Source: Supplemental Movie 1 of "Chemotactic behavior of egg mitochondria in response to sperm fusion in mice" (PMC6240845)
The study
The authors label living mouse eggs with fluorescent dyes and film them with and without sperm, and after drug treatments or injection of sperm extract, to study how calcium, mitochondria and sperm fusion are related.

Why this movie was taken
It is the basic recording of an egg with sperm added. Metaphase II eggs from C57BL/6N females had their cumulus cells and zona pellucida removed, then were loaded with MitoTracker Red CMXRos (red; mitochondria, loaded according to membrane potential), Oregon Green 488 BAPTA-1 AM (green; brighter when calcium rises) and DAPI (DNA; presumably the blue signal). Sperm from B6C3F1 males were added to the medium; the paper counts time from sperm addition. Eggs were kept at 37 °C under a CSU-Frontier confocal system, scanned every 5 min, and Z-stacks were reconstructed as 3D movies. Single merged-colour view, with part of a neighbouring egg at the left edge. The printed clock (h:min:s) runs from 0 to about 5 h 50 min. No scale bar is visible in the supplied frames.

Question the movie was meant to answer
How do the calcium signal and the mitochondrial signal behave over time in an egg after sperm are added?

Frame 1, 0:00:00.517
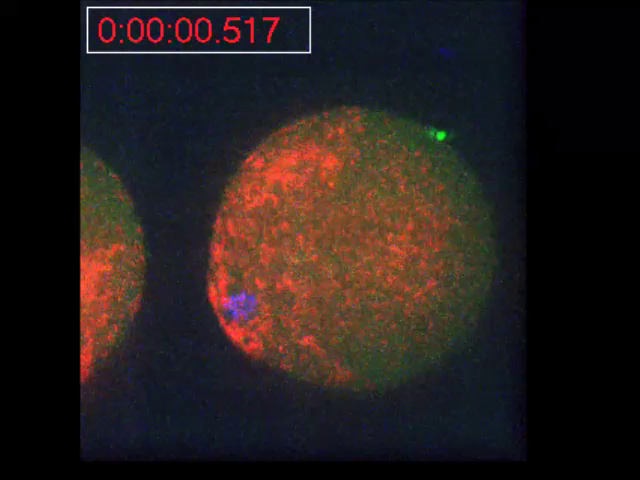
The mouse egg is waiting at metaphase II, held by high CDK1 activity until a sperm releases it. In other work, sperm bind and fuse through IZUMO1 and JUNO, then deliver PLCζ. The IP3 this generates opens calcium stores in the ER, and repeated calcium rises drive cyclin B destruction, anaphase II and second polar body release. Mitochondria supply the ATP that refills those stores and also take up calcium, so the experiment follows both signals after sperm addition. Single spikes usually last about a minute, so scans every 5 min can miss or alias them.

At this moment the egg looks unactivated. Its DAPI-stained chromosomes form one compact cluster just beneath the cortex, as expected for a metaphase plate, with no second DNA mass visible inside. Oregon Green is dim and even across the cytoplasm, consistent with resting calcium. MitoTracker-loaded, polarized mitochondria fill the cytoplasm but concentrate in the chromosome-containing half, leaving the opposite cortex poor in them; the neighbouring egg is similarly uneven. One intense Oregon Green spot sits on the surface away from the chromosomes. It is probably a dye-loaded cell fragment or polar body remnant; without a clear DAPI signal there, I would not call it a sperm.

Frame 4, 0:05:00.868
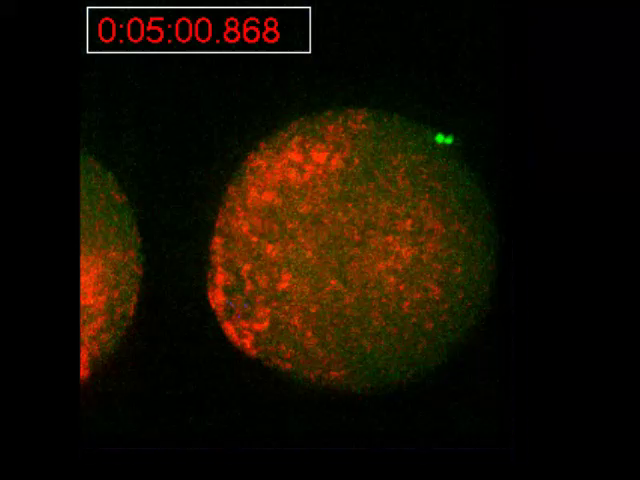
The egg still looks arrested five minutes after sperm addition. Its cytoplasmic Oregon Green remains dim and even, with no elevated calcium at this scan; a brief spike between scans could have been missed. In other work, zona-free mouse eggs often need longer than this for a sperm to bind, fuse and deliver enough PLCζ to start the oscillations.

The chromosomes have probably not moved or dispersed. DAPI falls to a few specks at the same cortical site, but the background in that channel darkens too, so this reflects detection rather than DNA loss. Mitochondria outline a pocket there with little MitoTracker, consistent with a meiotic spindle excluding organelles from its interior. They keep their bias toward the chromosome-containing half and remain polarized; their slightly clumpier look could be real local clustering or just the contrast change.

The bright surface body now resolves into two adjoining spots, which fits loosely attached fragments shifting or turning, and says nothing about the egg's own calcium.

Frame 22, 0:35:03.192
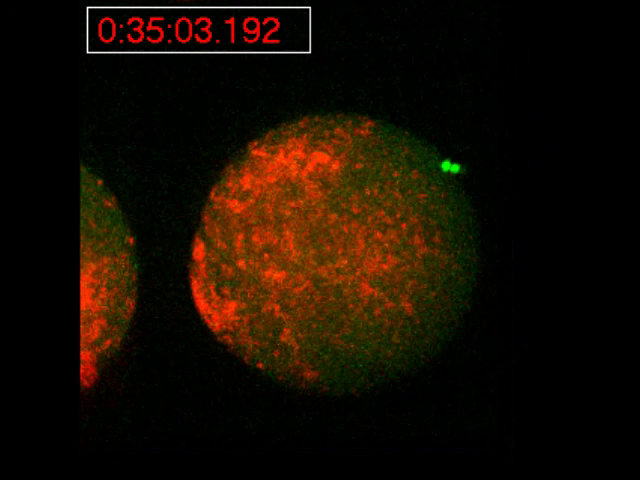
The egg still gives no clear sign of activation 35 minutes after sperm addition. Cytoplasmic Oregon Green stays low at every scan, so there is no sustained calcium rise. Separate spikes could still be missed: in other zona-free mouse eggs, wild-type sperm gave one about every four minutes (PMC10779150). No second polar body is forming. A short row of faint DAPI specks marks the cortical site at 0:15 and 0:25, within the mitochondria-poor pocket, as expected if the chromosomes are still gathered on a metaphase plate. By 0:35 DAPI is too faint to judge whether anaphase has begun.

The egg drifts and turns slightly as a unit: the chromosome specks, the main mitochondrial cluster and the surface bodies shift around the egg by a similar small angle, roughly 10 degrees. The paired bodies are therefore probably attached to the egg, more firmly than I suggested earlier. Beating sperm can turn zona-free eggs, but no sperm is visible and passive drift would also do this.

Mitochondria keep their polar bias. MitoTracker creeps up by about a tenth from 0:20, and the neighbouring egg's rises as much, so continued dye uptake or detection is likelier than a response to sperm. The denser band beside the pocket may be modest local clustering or just the changed viewing angle.

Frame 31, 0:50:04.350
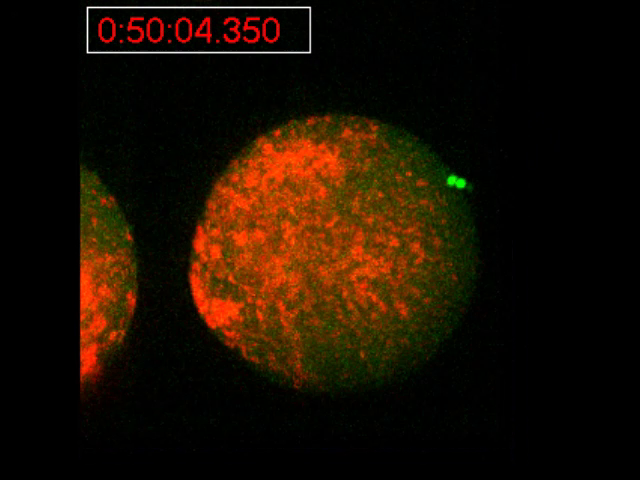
The egg still looks arrested, while its mitochondrial signal rises in step with the neighbouring egg's. MitoTracker brightens most at the 45- and 50-minute scans, continuing a slow climb; between 0:35 and 0:50 it gains about 20% in both eggs. Oregon Green also drifts up slightly and equally in the two, without a calcium transient in either. A shared cause, such as continued dye uptake or a change in focus or detection, is therefore the simplest reading. Greater mitochondrial polarization in both eggs remains possible, but nothing here ties the rise to hidden calcium spikes or to sperm fusion.

Mitochondria also look more clustered, in the dense patch along the cortex and in a clump beside the spindle pocket; local aggregation is plausible, though brighter signal makes neighbouring organelles merge. The pocket is again clear and briefly holds a faint DAPI speck, supporting a spindle still at that site, so its earlier apparent shrinkage was probably a viewing effect. No second polar body is emerging.

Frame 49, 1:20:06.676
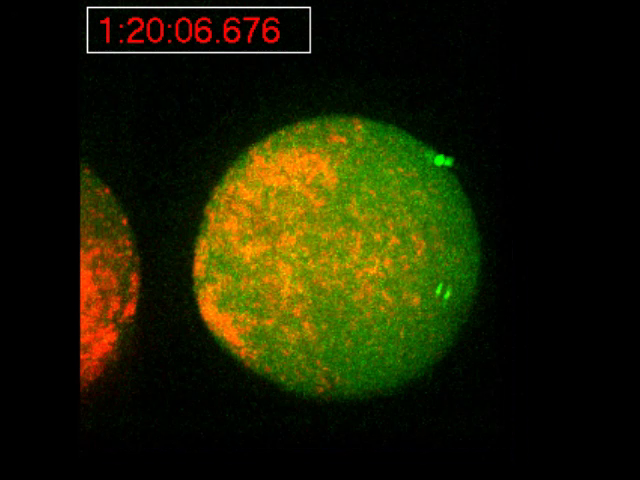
The egg now shows its first clear calcium rise, so it is probably being activated. Oregon Green is flat through 1:10, lifts slightly across the whole cytoplasm at 1:15 (about 15%), then more than doubles at 1:20. The neighbouring egg barely changes, which argues against a detection change and for a signal specific to this egg. The 1:15 lift may be the start of the same transient or the edge of a separate spike. In other work, the first transient lasts several minutes (PMC10741559), so adjacent scans could both catch it.

A narrow, bright rod appears over the mitochondria-poor cortex at 1:15, the same scan as the slight lift. It is about a tenth of the egg's diameter in length, which suits a mouse sperm head seen edge-on; its two short parallel images at 1:20 could be one object that moved during the Z-scan. In other work, sperm usually fuse away from the spindle, as here, and PLCζ then triggers calcium release. Fusion itself is not resolved, nor is any wave's origin, since all parts of the egg rise together.

Mitochondria keep their MitoTracker signal and polar bias; their changed hue is mostly overlap with Oregon Green. The total MitoTracker signal stays level between 1:15 and 1:20. No second polar body is visible yet.

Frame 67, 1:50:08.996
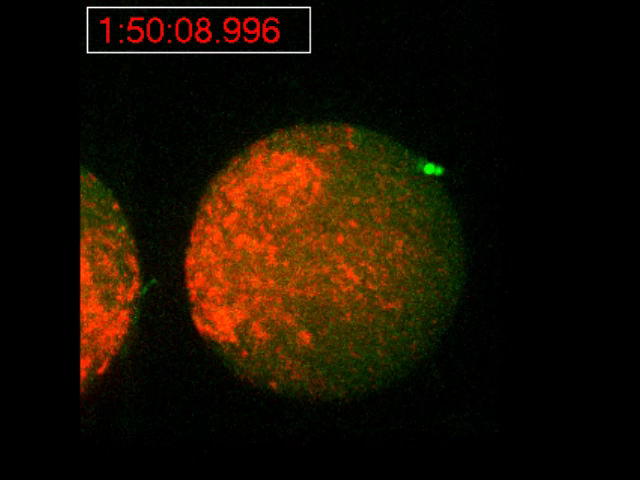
The egg is now producing repeated calcium rises, which strengthens the case that a sperm has activated it. Oregon Green falls by 1:25, stays low through 1:40, brightens throughout the cytoplasm at 1:45 to about the first peak's level and is low again at 1:50. The neighbour stays dim, so the second rise is also specific to this egg. Repetition fits continued PLCζ-driven IP3 release from the ER, with pumps clearing calcium between spikes. The 25 minutes between bright scans is probably not the true period: in other zona-free mouse eggs the interval was about four minutes (PMC10779150), shorter than the gap between scans.

The rod is reduced to a small spot at 1:25 and is gone by 1:30, when a faint filament projects from the cortex a little way round from its site. That could be the tail of the same sperm after its head was taken in or turned out of view, but the filament is weak and does not persist. A thin filament, probably another sperm tail, later projects from the neighbour, without a visible calcium rise there.

Mitochondria remain MitoTracker-bright, with no clear loss or gain tied to either rise. Their thin cortical band becomes a thicker clump, perhaps through local aggregation or slight egg turning. The spindle pocket is harder to distinguish, and no second polar body is visible.

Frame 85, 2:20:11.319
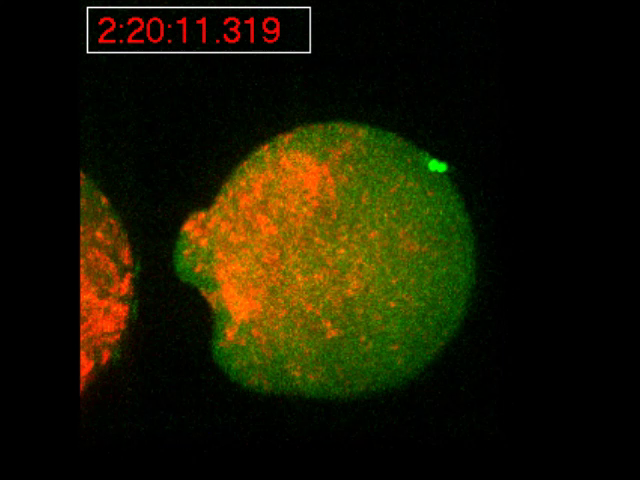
The egg is now completing meiosis II: it is probably extruding its second polar body, strong evidence that it has left metaphase arrest, some 45–50 minutes after the first calcium rise. The chromosome-side cortex flattens and peaks from about 2:05 over a thin MitoTracker-poor cap, and by 2:15–2:20 two bulges flank a notch: a distinct lobe on one side and a broader, mitochondria-poor shoulder on the other. In other work, anaphase II raises two cortical protrusions, one over each set of chromatids, with the furrow sinking between them; spindle rotation then sends one set into the polar body (PMC8448345). The paired bulges and notch match that arrangement, although neither chromatids nor spindle are visible. A fertilization cone is less likely, because the possible sperm rod lay over the opposite, mitochondria-poor cortex.

Oregon Green stays low from 1:55 to 2:15, then rises throughout the egg and lobe at 2:20 while the neighbour stays dim; it is lower than the first two rises, as it could be if the scan caught a spike's flank. Calcium signalling therefore continues during extrusion, though the lobe began forming before this detected rise.

Mitochondria remain MitoTracker-bright. Some enter one side of the lobe, but most stay in the egg, clustered behind the notch.

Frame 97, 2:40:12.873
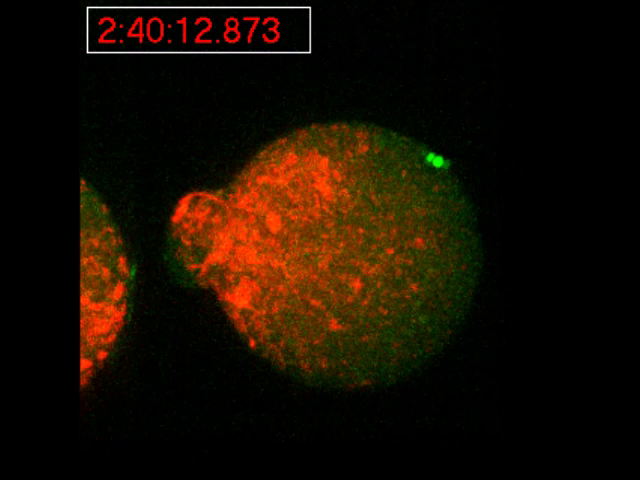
The egg is still driving out its second polar body while the protrusion beside it collapses. Between 2:20 and 2:40 the lobe enlarges and rounds, and the shoulder on the other side of the notch sinks back until the cortex there is smooth. In other work, the protrusion over the chromatids that stay in the egg collapses late in spindle rotation, as myosin II invades its cortex and those chromatids move inward (PMC8448345). The same sequence here makes it likely that rotation has chosen the lobe as the polar body, although the chromatids cannot be seen. The lobe still joins the egg broadly, so separation is not established.

Oregon Green falls throughout the egg and lobe by 2:25 and stays low through 2:40. The third rise has therefore been cleared, and extrusion continues without sustained high calcium, although brief spikes could be missed.

Mitochondria remain MitoTracker-bright, with dense clusters behind the lobe. They also spread into the collapsing shoulder and, increasingly, into the lobe, although overlap in the reconstruction may add signal. A smooth MitoTracker arc appears along the lobe's margin at 2:40, probably mitochondria aligned beneath the cortex; a dye-labelled sperm midpiece is possible but unproven.

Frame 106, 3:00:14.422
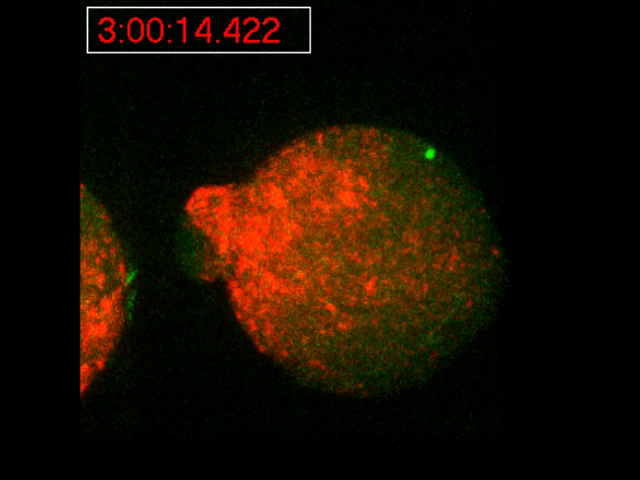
The egg holds its second polar body half-formed and begins to change shape on the opposite side. The lobe gains no measurable size between 2:40 and 3:00 and its broad base does not narrow, so abscission is not established; the furrow may be tightening slowly or out of view. By 3:00 the mitochondria-poor cortex opposite pushes out gently beside a flattened flank, close to where the earlier rod lay. In other work, sperm chromatin induces an actomyosin cap that protrudes as a fertilization cone (PMC2746308). That would fit, but no sperm DNA is visible and general cortical contraction could also do this.

Inside the lobe, mitochondria pack into one shoulder, continuous with the dense population behind it, while the outer part on the other side remains poor in MitoTracker but retains dim Oregon Green, showing that it contains cytoplasm. This sorting could reflect organelle exclusion by spindle remnants and chromatin, or cortical actin flow; slight turning could exaggerate it. The MitoTracker arc flattens by 2:45 and merges into this packed region by 3:00, favouring cortical mitochondria over a sperm midpiece.

Oregon Green shows no clear fourth rise: the faint lift at 2:45–2:50 is too small to call, and it is low again at 3:00. No scan falls between 2:50 and 3:00, so a spike is even easier to miss here. Elongated signals on the neighbour are probably sperm, but its cytoplasm shows no calcium response.

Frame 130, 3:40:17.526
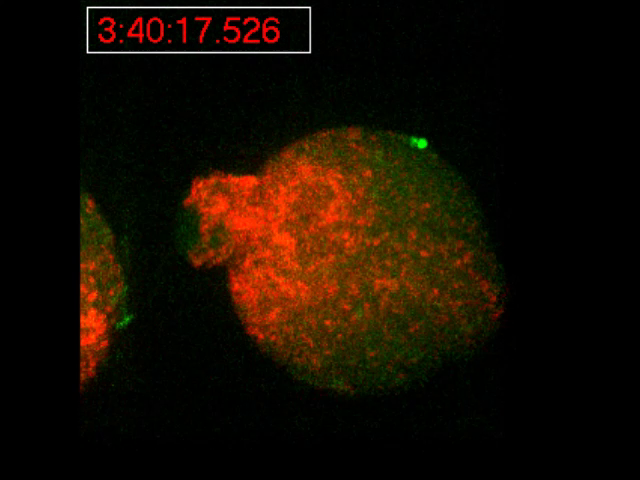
The egg is reorganizing its cytoplasm while its second polar body stays attached by a broad neck, so abscission still cannot be claimed. Inside the lobe, mitochondria spread into both shoulders between 3:05 and 3:20, leaving an outer, MitoTracker-poor pocket filled with dim Oregon Green. This suggests that the one-sided sorting I described was temporary or partly due to viewing angle. Chromatin or spindle remnants could exclude organelles from the pocket, but no DAPI marks it.

Within the egg, mitochondria behind the lobe increasingly outline a rounder, MitoTracker-poorer area by 3:30–3:40. A forming female pronucleus is possible, but without visible DNA it could be a chance gap in the network.

The opposite cortical bulge grows through 3:40, and mitochondria gather in it. It stays close to the direction in which the rod was seen, which favours a fertilization cone. In other work such cones behave like abortive polar bodies: sperm chromatin polarizes the cortex but recruits no spindle, so they never pinch off (PMC2746308). The slight turning of the egg since then, and the absence of visible sperm DNA, keep general cortical contraction possible.

Oregon Green varies too little to call a fourth rise, although spikes between scans remain possible. MitoTracker declines only slightly, so mitochondria show no clear depolarization.

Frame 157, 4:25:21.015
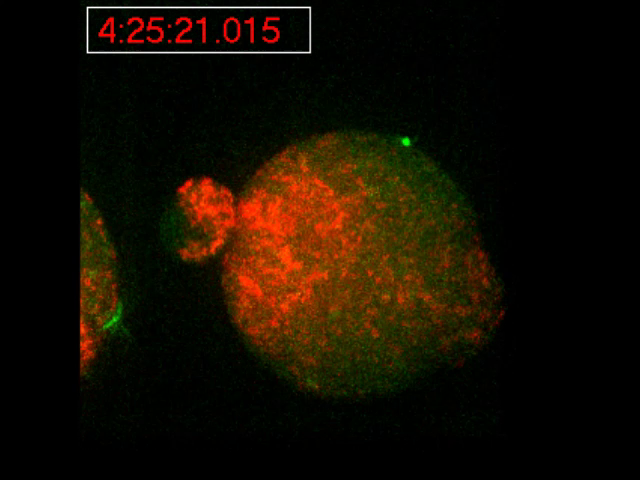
The egg is closing off its second polar body, completing the slow phase of meiotic cytokinesis. The broad neck narrows from about 3:55, is reduced to a mitochondria-filled bridge at 4:15–4:20, and by 4:25 a thin cleft divides the rounded polar body from most of the egg. An actomyosin ring probably drew the membrane in and squeezed mitochondria out of the bridge. A fine midbody link could persist unseen, so final abscission is likely but unproven.

The polar body keeps many MitoTracker-bright mitochondria, packed toward the egg and around a MitoTracker-poor centre, while its outer cap still lacks them. Chromatin could occupy either space, but DAPI shows none.

In the egg, the rounder mitochondria-poor area remains until about 4:00, then blurs, weakening my suggestion of a female pronucleus. The opposite bulge persists with mitochondria gathered there, so a fertilization cone remains likely but unproven. Oregon Green shows no whole-egg rise, though spikes could be missed; MitoTracker is only slightly weaker than at 3:40.

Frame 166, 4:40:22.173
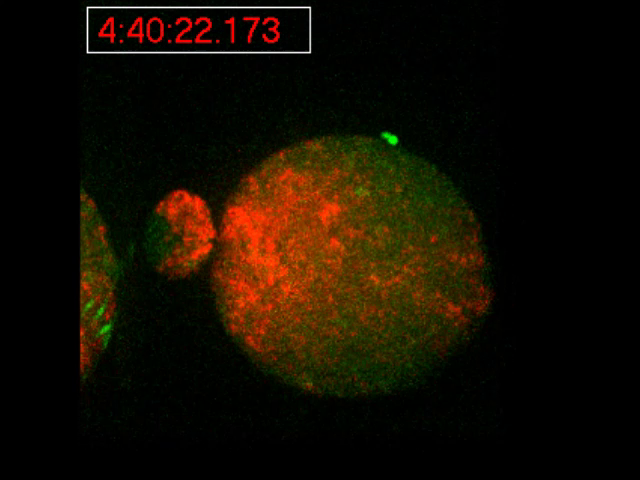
The egg is rounding up as its second polar body becomes a nearly separate cell. A dark gap divides them at 4:30 and 4:35. At 4:40 the polar body points toward the egg and almost touches it, perhaps where a midbody link remains, so abscission is still likely rather than proven. Mitochondria now fill more of the polar body's centre, making chromatin there less likely, while its outer cap stays MitoTracker-poor.

On the opposite side, the bulge is still prominent at 4:30 and 4:35, then shrinks to a slight corner within one scan, by 4:40. In other work, fertilization cones never pinch off and regress by the time pronuclei form (PMC2746308), so this modestly supports a cone. General cortical relaxation or turning out of view could also do it, although the surface bodies barely move around the egg. No pronucleus or sperm DNA is visible.

Oregon Green shows no whole-egg rise, and MitoTracker keeps its polar bias. Several elongated signals, probably sperm or one moving during the Z-scan, lie on the neighbour without a calcium response.

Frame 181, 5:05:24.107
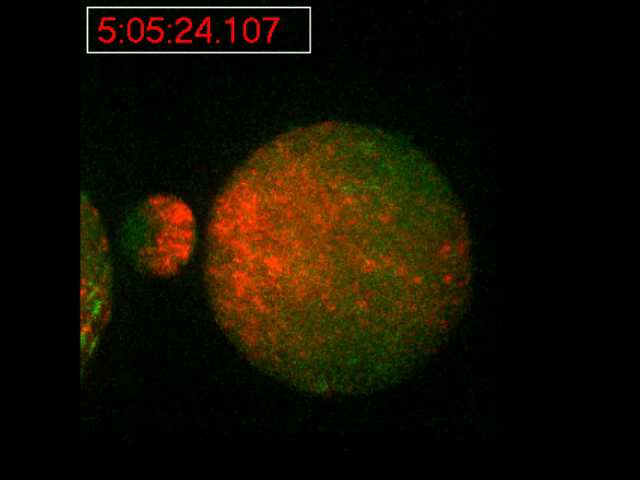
The egg is settling into a rounded, interphase-like shape with its second polar body beside it, consistent with meiosis II being finished. A clear gap appears at 4:45 and widens slightly by 5:05 with no visible bridge. This strengthens the case for abscission, although a fine midbody link could still escape detection. The opposite corner flattens away by about 5:00, fitting relaxation of cortical tension or the end of a fertilization cone's regression.

Mitochondria in the egg become less clumped and more evenly spread, while keeping their polar bias. Cytoskeletal remodelling after meiosis probably helps disperse them. The polar body's mitochondria stay bright and pack toward the egg, leaving its outer cap MitoTracker-poor. The egg's modest MitoTracker softening may therefore reflect dispersal rather than depolarization.

Oregon Green shows no whole-egg rise, so any continuing spikes fall between scans. The surface bodies fade from 4:45 and are gone by 4:55; they probably detached or moved out of view. No pronucleus is recognizable.

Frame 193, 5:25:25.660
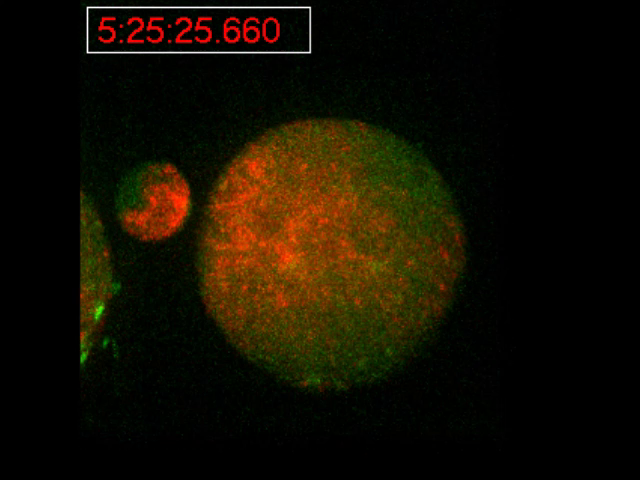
The egg probably remains in the early interphase-like state after meiosis II, and its cytoplasm is still reorganizing. Mitochondria lose more of their coarse clumps and spread more evenly, though they still favour the polar-body side. The egg's MitoTracker signal softens while the polar body's stays bright; dispersal fits, but a slight loss of potential, or of dye from the egg, cannot be excluded.

From 5:15 to 5:25, mitochondria leave a small, ill-defined poor patch in the cytoplasm on the polar-body side. A female pronucleus forming near the retained chromatids could exclude them, and roughly four hours after the first detected calcium rise is plausible timing, but without visible DNA this is only a guess.

The polar body shifts a short way around the egg, keeping an open gap, which adds support for abscission. Its mitochondria now form a crescent around the MitoTracker-poor cap. Oregon Green shows no whole-egg rise, and the neighbour, probably still carrying sperm, shows no response.

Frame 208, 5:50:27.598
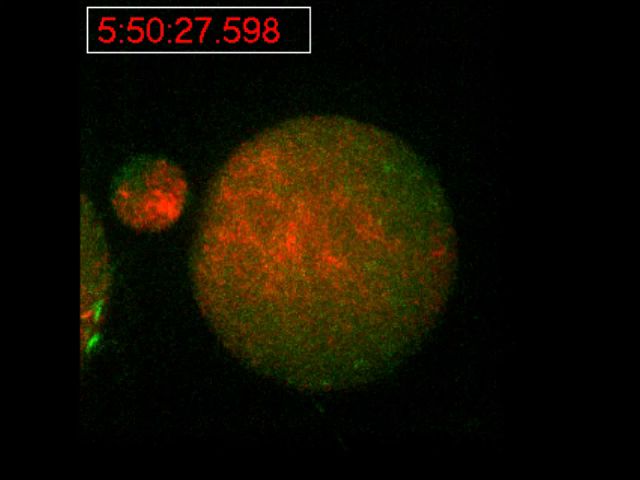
The egg stays in its quiet, probably interphase-like state, with only slow rearrangement of its organelles. Mitochondria keep a weakening bias toward the polar-body side and gather into short strands toward the centre by 5:45–5:50, so dispersal is incomplete; microtubules and actin could reposition them. The MitoTracker-poor patch blurs instead of rounding into a stable nucleus-sized area, weakening my female pronucleus suggestion.

The polar body remains separate across an open gap. Its MitoTracker-poor cap moves round to one side without shrinking, still about a third of its visible area, so the polar body is probably turning. Its mitochondria form a bright clump facing the egg.

From 5:30 a faint filament projects outward from close to the egg's cortex, well away from the polar body, and by 5:40 it is long enough to be a sperm tail. A compact Oregon Green spot in the cortex nearby, already present at earlier scans, could be its head or an unrelated granule. A late-binding sperm is likely; fusion is not visible. Oregon Green shows no whole-egg rise, so only three strong rises were detected in all; spikes between scans remain possible. MitoTracker declines by several percent in both egg and polar body, without collapse in either.

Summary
A mouse egg waits at metaphase II until a sperm triggers calcium release; in other work, PLCζ drives this through IP3, and the resulting cyclin B destruction ends the arrest. Here the egg stays outwardly arrested for over an hour, with cortical chromosomes and polarized mitochondria concentrated in that half. MitoTracker climbs from about 0:20 to 0:50, equally in the neighbouring egg. A probable sperm head appears over the opposite cortex at 1:15, together with a slight calcium lift; strong whole-egg rises are caught at 1:20, 1:45 and 2:20, each cleared by the next scan. The chromosome-side cortex deforms at about 2:05 and raises two protrusions beside a notch by 2:20. One collapses by 2:40, as after spindle rotation in other oocytes (PMC8448345); the other becomes the second polar body. Its neck narrows from about 3:55, a cleft appears by 4:25 and a clear gap opens from 4:45, so abscission is likely. A bulge near the sperm's site, probably a fertilization cone, is visible by 3:00, grows, collapses between 4:35 and 4:40 and is gone by about 5:00. Mitochondria then partly disperse. No pronucleus is recognizable by 5:50.

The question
The movie answers partly. Calcium is low through 1:10, lifts slightly at 1:15, rises strongly at 1:20, 1:45 and 2:20, and shows no clear later rise. Together with polar body extrusion, this supports activation, probably by sperm, although fusion is not seen. Fertilized mouse eggs typically give 10–20 spikes over 3–4 h (PMC10741559), so scans every 5 min, with one missing at 2:55, cannot give the true number, period or end.

MitoTracker peaks near 0:50, before the first detected rise, and then falls slowly, ending about 30% lower by 5:50. The total signal stays level across the calcium peaks, so no change is clearly tied to calcium. The late spreading of mitochondria mixes dispersal with this slow decline. Bleaching, dye loss or falling potential could cause the decline; CMXRos can bind proteins and persist, so its signal does not measure potential simply. One egg without a sperm-free control cannot establish cause.

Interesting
1. The neighbour's MitoTracker also rises and later falls, even more steeply, although no calcium rise is detected there. Dye uptake followed by bleaching or loss would affect both eggs without any role for sperm. I am confident of the shared rise, less of the shared fall, because the neighbour drifts and may turn. TMRM with a potential-independent mitochondrial marker, sperm-free eggs and an FCCP endpoint would separate these.

2. The second polar body takes almost two and a half hours from first deformation to the first dark gap, with a broad neck until about 3:55, and ends large, about 0.3 of the egg's diameter. Elsewhere the ring closes within about an hour (PMC8448345), and another egg filmed in this study rounds off a smaller one in about half an hour. The early steps are prompt here, so the delay lies in ring closure, perhaps because the furrow is weakened by dye, light or the concurrent cone. The delay is well supported, the cause is a guess. Filming actin and tubulin reporters at lower light, with and without dyes, would test it.

3. The neighbouring egg probably carries sperm for hours without a detected calcium rise. These sperm may bind without fusing, or its spikes may be missed; part of that egg is also out of view. I am moderately confident of the sperm, less of the silence. Scans every 10–20 s with a dye-transfer fusion assay would distinguish them.

